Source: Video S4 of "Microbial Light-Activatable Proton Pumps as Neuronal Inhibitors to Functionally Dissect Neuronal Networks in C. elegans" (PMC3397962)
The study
The authors express light-driven pumps meant to hyperpolarise cells (Mac, Arch, NpHR) in muscles or neurons of C. elegans, some together with the light-activated depolarising channel ChR2, and record behaviour or currents under light.

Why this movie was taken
It tests one-colour, whole-field illumination of a worm carrying both tools. Strain ZX972 (lite-1 background) has ChR2::YFP in the sensory neurons ASH and, weakly, ASI (sra-6 promoter), and Mac::mCherry in command interneurons and other cells (glr-1 promoter). A young adult crawls freely on agar, filmed through a stereomicroscope; the fluorescent tags are not what is imaged. Blue light (450–490 nm, 0.41 mW/mm2) is given for 3 s. An opening title card has a worm diagram: ASH/ASI green, AVA, AVD, AVE and PVC red. Later frames carry a graph of velocity (mm/min, red line; negative means backward) against time (s); blue shading at about 3–6 s appears to mark the light. No scale bar is visible in the frames supplied.

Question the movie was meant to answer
What does the worm's movement do before, during and after the blue light?

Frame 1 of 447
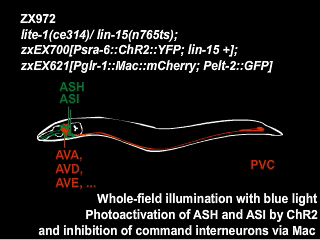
The system is the worm's escape circuit, in which a nociceptor in the head can override forward crawling. From other work, ASH senses noxious stimuli and releases glutamate onto the command interneurons AVA, AVD and AVE, which drive A-type motor neurons and send the body wave backward. PVC, in the tail, instead promotes forward crawling through B-type motor neurons. The card's diagram places ASH and ASI in the head beside AVA, AVD and AVE, with PVC's cell body near the tail and its process running along the ventral side.

One blue light should act on both layers. ChR2 admits cations and depolarises ASH, while Mac pumps protons out and hyperpolarises the glr-1 cells. ChR2 in ASH would normally trigger a reversal, so the test is whether Mac silences the next layer strongly enough to block it. Because Mac also sits in PVC, forward drive may weaken too, and slowing or stopping would be as informative as a missing reversal. The lite-1 mutation removes most of the worm's own blue-light avoidance, which could otherwise mimic an ASH response.

This frame is only the title card, so no animal is visible and its crawling state before light is still unknown.

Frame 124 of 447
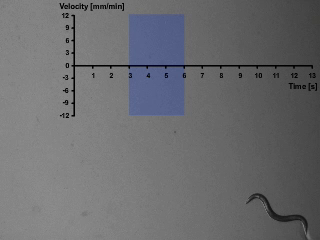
Before the blue light, the worm's motor system is intact: its body holds a smooth S-shaped wave with about three alternating bends. In crawling worms, cholinergic motor neurons contract the muscle on one side while GABAergic D-type neurons relax the opposite side. Because the animal lies on its side, these bends are dorsoventral. The regular posture suggests that carrying ChR2 and Mac does not by itself grossly disturb body bending. Both tools should be largely idle without blue light, leaving ASH quiet and the command interneurons free to set direction.

The velocity graph has axes and the light window but no trace yet, so this is probably the start of the recording. A single posture cannot show direction, since forward and backward waves can look alike. However, the body tapers near the field edge into a pale groove pressed in the agar, and no groove lies beyond the free tip. The worm has therefore probably been crawling forward toward that tip, driven by PVC and AVB through the B-type motor neurons, but this needs later frames.

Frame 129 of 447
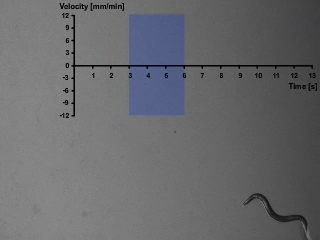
The worm is crawling along its own track with the undulation circuit running. The free tip advances by a small step, while the bends behind it stay almost fixed relative to the agar. In crawling worms, each body segment follows the groove left by the one ahead, so the muscle wave passes back along the body as fast as the body slides forward.

If the leading tip is the head, this is forward movement, probably B-type motor neurons driven by AVB and PVC. The other end fits a tail: it tapers to a dark point and draws away slightly from the pale groove behind it, which runs to the field edge. A tail-first slide is therefore unlikely, although the head is not yet proven. The velocity trace has not begun, so there is no sign yet of ChR2 or Mac acting, and this remains baseline.

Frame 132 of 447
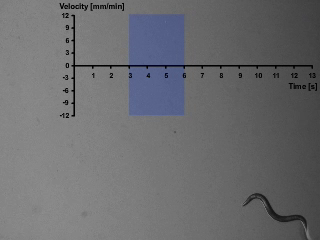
The worm's motor circuit is essentially in the same state as before. The free tip edges slightly further along the line of its existing bend, while the bends behind it hold their places on the agar. This fits slow, continued crawling with little slip, but the step is too small to give a speed or rule out a near-pause.

The tip shows no clear sideways swing, and no new bend has formed there, so this is not yet a full cycle of alternating dorsal and ventral muscle contraction. Crawling worms typically take a second or more per cycle, so a few frames would be expected to catch only a fraction of one.

The velocity trace is still absent, and nothing suggests that ASH has been driven or the glr-1 cells silenced. The baseline reading stands, with forward movement still probable rather than proven.

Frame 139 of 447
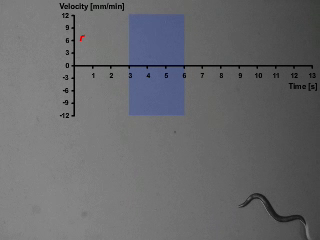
The worm is crawling forward, so the forward motor circuit is in control before the light. The velocity trace now begins at about +6 mm/min and reaches about +7 by roughly 0.5 s, and since negative values mean backward, the leading tip is the head. This settles the earlier doubt about a tail-first slide and argues against a near-pause. The first rise is too brief to count as real acceleration.

The head has also begun to swing: its tip, which was angled along the existing bend, now turns the opposite way as it advances, while the bends behind barely shift on the agar. Head motor neurons and muscles are probably starting the next half-cycle, with the dorsal–ventral balance of contraction switching at the nose. B-type motor neurons would then pass that bend toward the tail.

Blue light is still over 2 s away, so this is the forward baseline against which ChR2 and Mac will be judged.

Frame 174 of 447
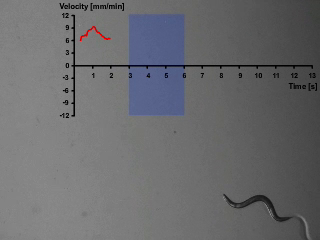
The worm keeps crawling forward before the light, and its head motor circuit has built the next bend. The head, just starting to turn at the last note, curls steadily to that side over about 1.4 s, leaving a full bend behind it while the older bends hold almost still on the agar. Head muscles on one side are probably staying contracted while those opposite relax, with B-type motor neurons carrying earlier bends tailward. The tail slides out of its groove, which lengthens behind it in the agar, so thrust is reaching the rear of the body.

Speed climbs to about +9 mm/min near 1 s, then eases to about +6.5 by 2 s. With no blue light, neither ChR2 nor Mac explains this; it is probably ordinary variation, perhaps tied to the undulation phase. A slowing of this size under light would therefore be weak evidence for Mac.

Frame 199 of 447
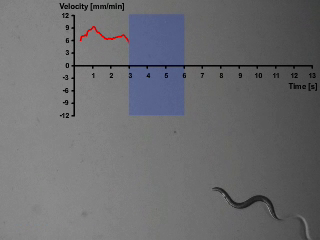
The forward circuit drives the worm right up to the light, and its head motor system has now switched sides. The head first curls a little further the same way, then from about 2.2 s swings back, so that by 3 s the nose has bent over into a new, opposite curve. Head muscles on the previously relaxed side are probably now contracting. The half-cycle that began near 0.5 s thus lasted roughly 1.7 s. The older bends hold their places on the agar while the tail is drawn along the groove, so thrust is passing back with little slip.

Speed rises from about +6.5 to +7.3 mm/min, then drops to about +5.5 at 3 s. The drop starts near 2.7 s, but the marked window is probably late: the agar brightens evenly at about 2.8 s, as if the light were already on. The body itself keeps sliding at close to its earlier pace until almost 3 s, so the trace is probably smoothed and leaks the coming slowdown backward in time. The drop therefore may well be the first response of ASH or the glr-1 cells, and undulation phase is not needed to explain it.

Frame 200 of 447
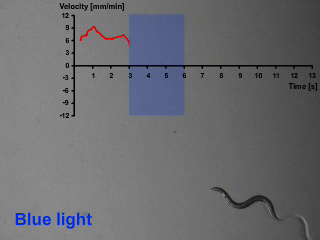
The worm is just beginning to brake as the light is marked on, so ChR2 and Mac are probably already acting. The "Blue light" label appears as the trace enters the shaded window, but the agar had already brightened about 0.2 s earlier. From other work, ChR2 opens and Mac starts pumping within milliseconds. ASH is therefore probably depolarised already while the glr-1 cells are pulled more negative, and the balance between these two inputs onto AVA, AVD and AVE is being set. A delay near 0.2 s is enough for a change in neurons to reach the muscle wave.

Posture is unchanged in this single step, with the nose still in its new bend. Speed slips from about +5.5 to +5 mm/min. Because the fall follows the real light onset, it is a plausible first response, but it does not say which tool causes it: in the study's worm with the same ChR2 but no Mac, forward crawling also brakes first under the same light.

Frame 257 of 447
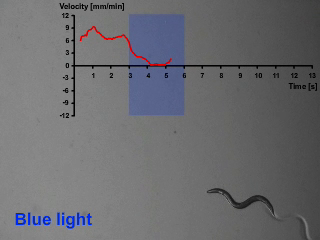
The worm brakes to a standstill under blue light but does not reverse, so the ASH escape signal is failing to drive backward crawling. The body drops quickly to about a third of its earlier pace by roughly 3.1 s, creeps for nearly a second, and is stationary from about 4 to 5 s with no backward slip; the trace falls to +2 and then nearly zero.

In the same study, a worm with the same ChR2 but no Mac begins to back up within about half a second of the same light and reaches about −15 mm/min. ASH drive alone thus gives a reversal there, not a lasting pause. Mac is probably holding AVA, AVD and AVE too negative to recruit A-type motor neurons, while silencing PVC and AVB, which also use this promoter (PMC3431400), removes forward drive. A worm with Mac alone in these cells would test the second part.

The body keeps its S-shaped bends, so the wave has stalled rather than collapsed. The head does not freeze at once: over about 0.9 s the nose bends some 30° further to the side it had just turned to, then holds. Near 5.3 s speed edges up to +1.5 in a slight forward slip.

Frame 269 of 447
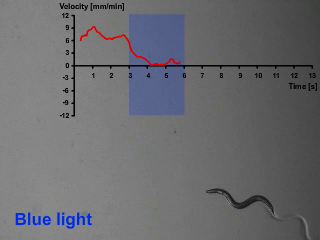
The worm's locomotor circuit stays held near a standstill to the end of the light, and the escape command still does not break through. The rise near 5.3 s peaks at about +1.5 mm/min and falls back to roughly +0.5 by 5.5 s, so the recovery hinted at in the last note was only a brief forward slip. The nose gains a tiny distance along its line, while the bends behind it stay in place and no new head swing forms.

Nearly 3 s without negative velocity suggests that the block outlasts the first burst of ASH drive. In other work, ChR2 desensitises under continued light (PMC5794093), so the balance in AVA, AVD and AVE may shift further toward Mac as the light continues. A stalled pause caused by ASH itself is less likely, since the ChR2-only worm of this study keeps backing up through the whole pulse. What the worm does once the light ends, when Mac stops pumping, should help show whether forward drive was merely being suppressed.

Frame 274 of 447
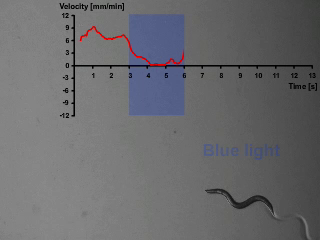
The worm's forward drive begins to return as the blue light ends, with no backward step. The agar dims again at about 5.8 s, so the light has probably gone off there, slightly before the label fades and the marked window closes at 6 s. Velocity climbs from about +0.8 to +3.5 mm/min by 6 s. The body keeps its S-shape and creeps forward, while the nose starts to straighten out of its stalled bend, the first sign of a new head swing.

The rise from about 5.8 s therefore follows light-off rather than preceding it, as expected if release from Mac starts the recovery. In other work, worm muscles silenced by Mac relax back with a time constant near 0.1 s after light (PMC5794093), so PVC and the other glr-1 cells could return toward rest and excite B-type motor neurons within this interval. Some of the early rise could still be smoothing of the trace.

AVA, AVD and AVE are also being released, so a late reversal from lingering ASH excitation remains possible. Whether this acceleration is sustained should help decide.

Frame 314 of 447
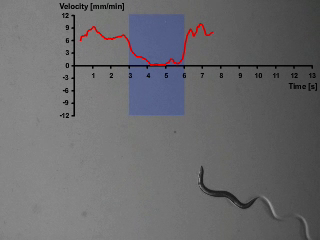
The worm's forward circuit recovers fully once the light is off, and no delayed reversal appears. Velocity shoots to about +8.5 mm/min by 6.3 s, dips, peaks near +10 around 7 s and settles to about +8 by 7.6 s. That is roughly the pre-light range, so rebound excitation need not be invoked.

The head motor system restarts too: within about 0.3 s the nose swings to the side opposite its stalled bend, then deepens into a nearly right-angled curve. The older bends stay in place on the agar while the tail slides out of its groove, so B-type motor neurons are probably passing the wave tailward again.

The rapid return shows that the stall was reversible, and fits PVC and other glr-1 cells recovering as Mac stops pumping. The study's ChR2-only worm behaves differently: it keeps backing up for nearly 2 s after its light ends and then turns sharply. Here the command cells are released from Mac at light-off, yet no such after-effect appears. ASH-evoked excitation may never have built up in AVA, AVD and AVE while they were silenced, although weaker ChR2 in this animal could also leave little to linger.

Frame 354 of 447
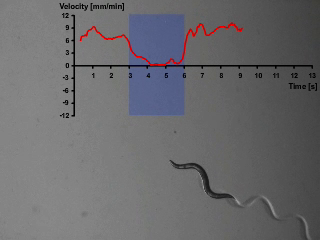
The worm's forward circuit now sustains full undulation rather than a brief restart, and still no reversal appears about 3 s after light-off. Velocity climbs from about +8 to +9 mm/min by 8 s, touches +10 near 8.6 s and is still close to +9 at 9.2 s.

The head motor system switches sides twice. The nose leaves its previous bend from about 7.6 s and curls the opposite way, then from about 8.8 s swings back. That half-cycle lasts roughly 1.2 s, shorter than the 1.7 s one before light, but it bends the head to the other side, so the two sides may simply differ. Older bends stay nearly fixed on the agar while the tail slides along its groove. B-type motor neurons are probably passing each bend tailward normally, so the stall left no visible deficit.

One refinement: speed now averages about +9 mm/min against about +7 before light, so mild rebound in the released glr-1 cells or arousal from ASH is possible, though ordinary variation in one worm could explain it.

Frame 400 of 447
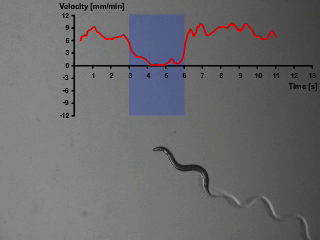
The worm's forward circuit settles back to its pre-light range, still with no reversal 5 s after light-off. Velocity touches about +10 mm/min near 9.4 s, sinks to about +6.3 by 10.4 s, then rises to +8 and ends near +7. This weakens the earlier suggestion of rebound in the glr-1 cells or arousal from ASH: any such boost was small or has faded.

The head motor system completes another half-cycle. The nose continues the swing begun near 8.8 s, advances along that line, then from about 10.5 s bends over to the opposite side, so the half-cycle again lasts roughly 1.7 s, as before light. Older bends stay nearly fixed on the agar while the tail follows them through, consistent with B-type motor neurons passing the wave tailward.

Speed is lowest just before the head switches sides, as it was near 2 s, which supports undulation phase as the cause of these modest dips. The near-zero stall under light remains far deeper and longer.

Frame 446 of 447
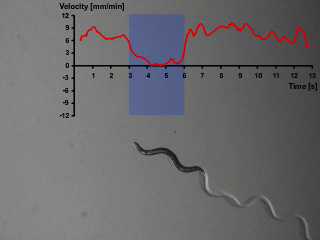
The worm's forward circuit stays in control to the end, with no reversal about 7 s after light-off. The nose first deepens its bend, then from about 11.5 s swings back and curls to the opposite side, while older bends stay nearly fixed on the agar and the tail follows through its groove. B-type motor neurons are probably still passing the wave tailward.

Velocity wavers between about +5 and +7 mm/min, jumps to about +9 near 12.3 s and ends near +4. The last drop comes mid-swing, which weakens my link between dips and head switching; tracking noise or smoothing at the trace's end may contribute.

Overall, the worm crawls forward, stalls under blue light without backing up, and resumes forward crawling once the light ends. The study's worm with the same ChR2 but no Mac reverses under the same light, so Mac blocking the ASH escape command while also weakening forward drive is the best reading. It still rests on one worm of each kind, and how strongly ChR2 drives ASH in this animal is not shown.

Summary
In the worm's escape circuit, ASH normally excites AVA, AVD and AVE, which drive backward crawling through A-type motor neurons, while PVC supports forward crawling through B-type motor neurons. Blue light should depolarise ASH through ChR2 and hyperpolarise the glr-1 cells, including AVB (PMC3431400), through Mac.

Before light, the worm crawls forward at about +6 to +9 mm/min, its head swinging side to side and its body following through the groove. The agar brightens for exactly 3 s, from about 2.8 to 5.8 s, so the light probably starts and ends about 0.2 s before the marked window. Within about 0.3 s of light-on the body slows to roughly a third of its pace; it then creeps, and is stationary from about 4 to 5 s, with a brief slip to +1.5 near 5.3 s. The nose bends some 30° further before it holds, and the body keeps its bends but stops passing them tailward. Speed rises from about 5.8 s, reaches +8.5 by 6.3 s and +10 near 7 s, and forward undulation continues to 13 s. Mac probably blocks the ASH command while weakening forward drive.

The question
The worm crawls forward before the light, slows to a standstill during it without reversing, and quickly resumes forward crawling afterward. For this worm's movement the answer is clear. Frames 139–194 show the forward baseline, frames 195–269 the braking and stall, frames 270–314 the recovery, and frames 354–446 sustained crawling with no delayed reversal; neither the trace nor the body goes clearly backward.

Why is partly answered. A worm of the same study with the same ChR2 but no Mac begins to reverse within about half a second of the same light, reaches about −15 mm/min, keeps backing up for nearly 2 s after light-off and then turns sharply. The missing reversal therefore fits Mac overriding ASH drive, and an ASH-evoked pause is less likely. ASH activity is not measured, so weaker ChR2 drive in this animal plus Mac silencing of forward cells could give the same stall. Mac alone in the glr-1 cells, and more worms, would be needed.

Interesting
1. The stalled worm holds its S-shaped bends. Motor neurons and muscle may keep their tone while the wave stops, as opposed to general paralysis; in other work, activating the stop neuron RIS halts worms with their posture and muscle tone kept (PMC6736843). The posture is clear, but the cause is uncertain, since the agar groove could also hold the shape. Calcium imaging of body muscle during light, or stalling worms in liquid, would test this.

2. The worm stops in two steps but restarts in one. It loses most of its speed within about 0.3 s of light, then creeps for nearly a second while the nose completes its bend; after light-off it is at full speed within about 0.5 s. Command drive may fall at once while the wave already in the body runs down. I am fairly sure of the two steps in this worm, less of their cause; the ChR2-only worm also brakes early, so ASH could contribute to the first step. Comparing the first half second in Mac-only and ChR2-only worms would test this.

3. The head finishes its bend in the first second of light, holds it, and restarts by swinging opposite, and the worm keeps its general course without the sharp turn seen in the ChR2-only worm. The rhythm may have paused and kept its phase instead of resetting. Confidence is low from one trial; stopping worms at different phases would test it.

